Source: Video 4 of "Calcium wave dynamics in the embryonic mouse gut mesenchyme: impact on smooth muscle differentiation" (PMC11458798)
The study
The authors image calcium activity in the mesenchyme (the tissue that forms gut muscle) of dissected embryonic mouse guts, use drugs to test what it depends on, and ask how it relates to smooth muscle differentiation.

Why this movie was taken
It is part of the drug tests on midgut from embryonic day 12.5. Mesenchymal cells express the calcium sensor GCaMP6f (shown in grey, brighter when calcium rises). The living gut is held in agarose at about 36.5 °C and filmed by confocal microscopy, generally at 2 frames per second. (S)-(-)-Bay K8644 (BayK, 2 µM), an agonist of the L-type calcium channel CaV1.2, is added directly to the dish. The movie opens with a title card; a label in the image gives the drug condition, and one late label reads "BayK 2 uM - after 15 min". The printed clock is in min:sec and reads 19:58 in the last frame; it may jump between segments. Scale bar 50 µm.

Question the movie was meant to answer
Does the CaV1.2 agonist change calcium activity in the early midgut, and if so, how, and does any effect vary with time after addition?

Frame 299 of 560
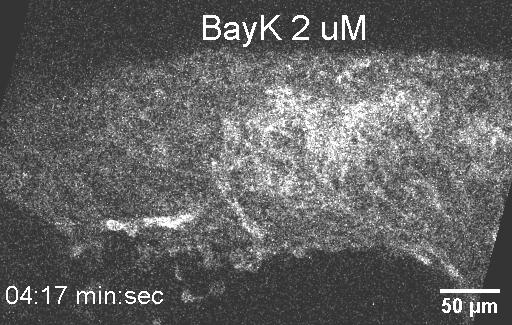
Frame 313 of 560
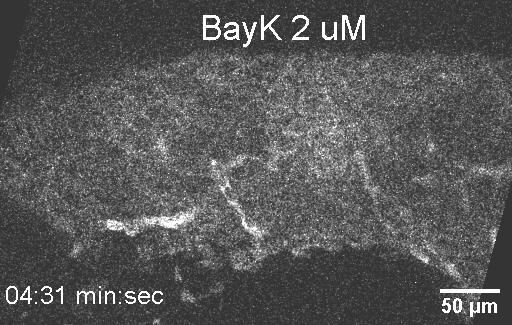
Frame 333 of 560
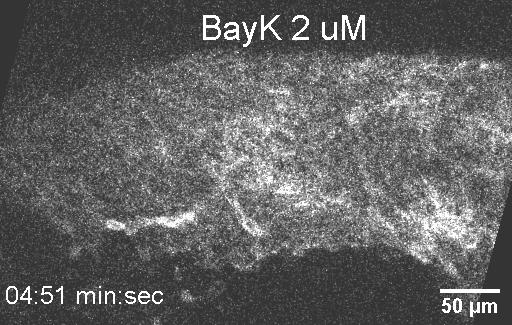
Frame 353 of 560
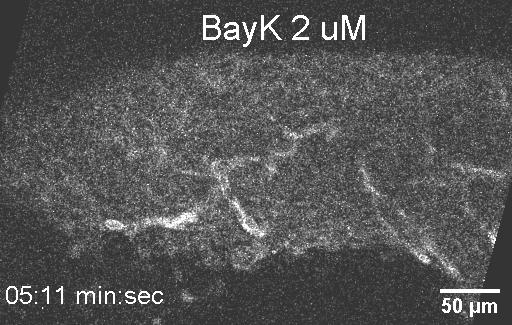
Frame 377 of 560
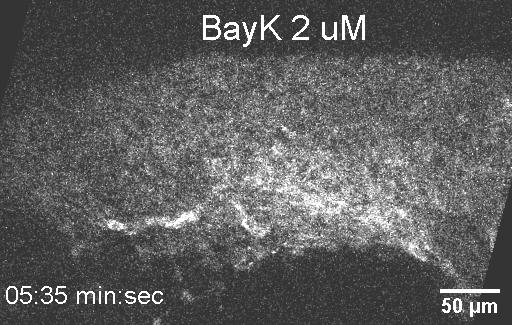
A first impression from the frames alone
The BayK response has two phases: large calcium plateaus first, then small, brief, frequent events. Soon after BayK the mesenchyme still fires all-or-rest events. Some become plateaus: about 13 s above half peak from 04:15, then about 21-22 s from 05:12 and 05:56, against 5-8 s in control. The rise is roughly twice that of control. By 18:06-19:58 events last mostly 3-4 s, are weaker than control and start 11-34 s apart. A plateau that ends within seconds fits prolonged CaV1.2 opening better than slow clearance (inference). The later phase is not a simple return to control, because rate and size change in opposite directions. Channel inactivation, upregulated potassium currents, drug loss, and a spontaneous rate change remain possible. This is one gut, with two control gaps, no vehicle control and about 11 min not shown.

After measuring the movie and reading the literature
Calcium drug effect has two phases: already published
A drug that holds open a muscle calcium channel is followed first by some larger, longer calcium flashes in one embryonic mouse gut and about 15 minutes later by small, mostly short, frequent ones, a sequence the source paper already reports and plots for four guts.

What could not be tested comes first. There is one BayK movie, no vehicle control, no washout and about 11 min unseen, so cause and mechanism rest on inference and on the paper's other guts.

The two-phase response is there. In one gut, 3 control events last 4.8-8.3 s at half height on the printed clock. After BayK, 3 of 6 events are plateaus of 13.7-21.8 s; none of the 3 control or 6 late events is. All 6 late events rise less than any control event, 5 of 6 last 4.0 s or less, and they start 10-34 s apart. Small blocks give the same durations. Resting brightness and a static cord hold steady enough to exclude bleaching or lost focus.

The wording is too strong in places. The first early event resembles the longest control event and two others are as short as control, so control v early duration is not significant over events (p=0.38). The twofold rise holds for 2 of 6 events, and saturation makes it a lower bound. One late event lasts 6-9 s.

The interpretation is partly supported. Between the same unsaturated levels, signal falls in 2.7-2.8 s after all 3 plateaus and 2.6-3.4 s after all 3 control events. That argues for a longer influx and against slower clearance. Assigning the influx to CaV1.2 is inferred from the drug's known action and the reported nifedipine block. Against a BayK-specific plateau, 1 of 3 untreated events in Video 6 lasts 16 s. The late phase is not simply crowding, because an event after a 34 s pause remains small, but inactivation, potassium-channel feedback, drug loss and spontaneous drift stay open.

The paper already states this sequence and plots it for 4 guts in Fig. 4c-e, with the same direction in 4 of 4 for early intensity and duration. On values I read by eye, the stated unpaired test does not reproduce the control v 1 min stars, while a paired test does.

Absolute time is uncertain. Fig. 4 has shorter durations and higher late rates than this clock. Frames of 0.5 s, the Methods' rate, would mostly reconcile them, but wavefront speed then exceeds Fig. 3e.

The nearest paper beyond the source, PMC5183594, shows sustained BayK force in artery without a later weak phase. What remains new is minor: intermittent, delayed plateaus with normal decay, in one gut.

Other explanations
1. Spontaneous plateaus. For: 1 of 3 untreated events in Video 6. Against: 0 of 3 controls here and 0 of 11 in Videos 1, 3, 5; rise in 4 of 4 guts in Fig. 4e. 0.15.

2. Handling, DMSO or focal shift. For: the plane moves at frames 167-170; no vehicle movie, so untested. Against: 21 s plateaus come 3-4 min later; 0 of 6 events after nifedipine (also in DMSO) are plateaus, although nifedipine itself suppresses waves, so this is a weak control. 0.1.

3. Late events small only because they follow closely. For: interval and width correlate (rho 0.64, p=0.018, n=13). Against: 1 late event after 34 s is still 3.7 s and 33 levels, v 6.3 s and 54 in control after 37 s; the 21.2 s plateau followed the shortest early interval, 24 s. 0.1 alone.

4. Slow clearance makes plateaus. Against: equal decay for 3 of 3. Display saturation does flatten the tops. 0.05.

5. Drug loss and return to control. Against: late rate higher and size lower than control in this gut. In Fig. 4c frequency is higher late in 4 of 4 guts (exact test p=0.029 on values read by eye). For: late v control is not significant for intensity (0.20) or duration (0.11) on the same test. 0.12.

6. Spontaneous rate drift during the 11 min not shown. Untested; the plotted 4-of-4 direction makes it less likely. 0.1.

7. Bleaching or focus drift. Against: resting and static signals hold. 0.04.

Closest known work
Nearest: PMC11458798 (source; text passages and Methods opened): same drug, dose, stage and movie; both phases, n=4. Left as new: only intermittency (3 of 6), delay, and equal decay, in one gut.

PMC5183594 (opened at selected passages): swine carotid strips; 100 nM Bay K8644 force rises steadily for 60 min and slowly to 120 min, blocked by nifedipine. Shared: L-type agonist gives prolonged activation. Differs: adult artery, force not calcium, no later weak phase.

PMC11363105 (opened at selected passages): embryonic enteric neurons; nicardipine nearly abolishes calcium activity; no BayK result in those passages.

PMC7418934 (opened at selected passages): small arteries; BayK gives transient nifedipine-sensitive spikes after nitric oxide loss; no two-phase sequence in those passages.

PMC3974850 (abstract opening only): bladder L-type sparklets and Bay K; subcellular.

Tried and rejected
Bleaching and focus loss. Averaging of asynchronous cells. Short interval as sole cause of small late events. Slow clearance (equal decay at fixed unsaturated levels, 3 of 3). Proving a twofold clock error by matching Fig. 3a to Video 3: no exact match; speed evidence goes against it. Exponential fits in the faster movies failed (too few samples). The 'right' fit at onset 355 and 'left' fit at 400 had a contaminated baseline and were discarded.

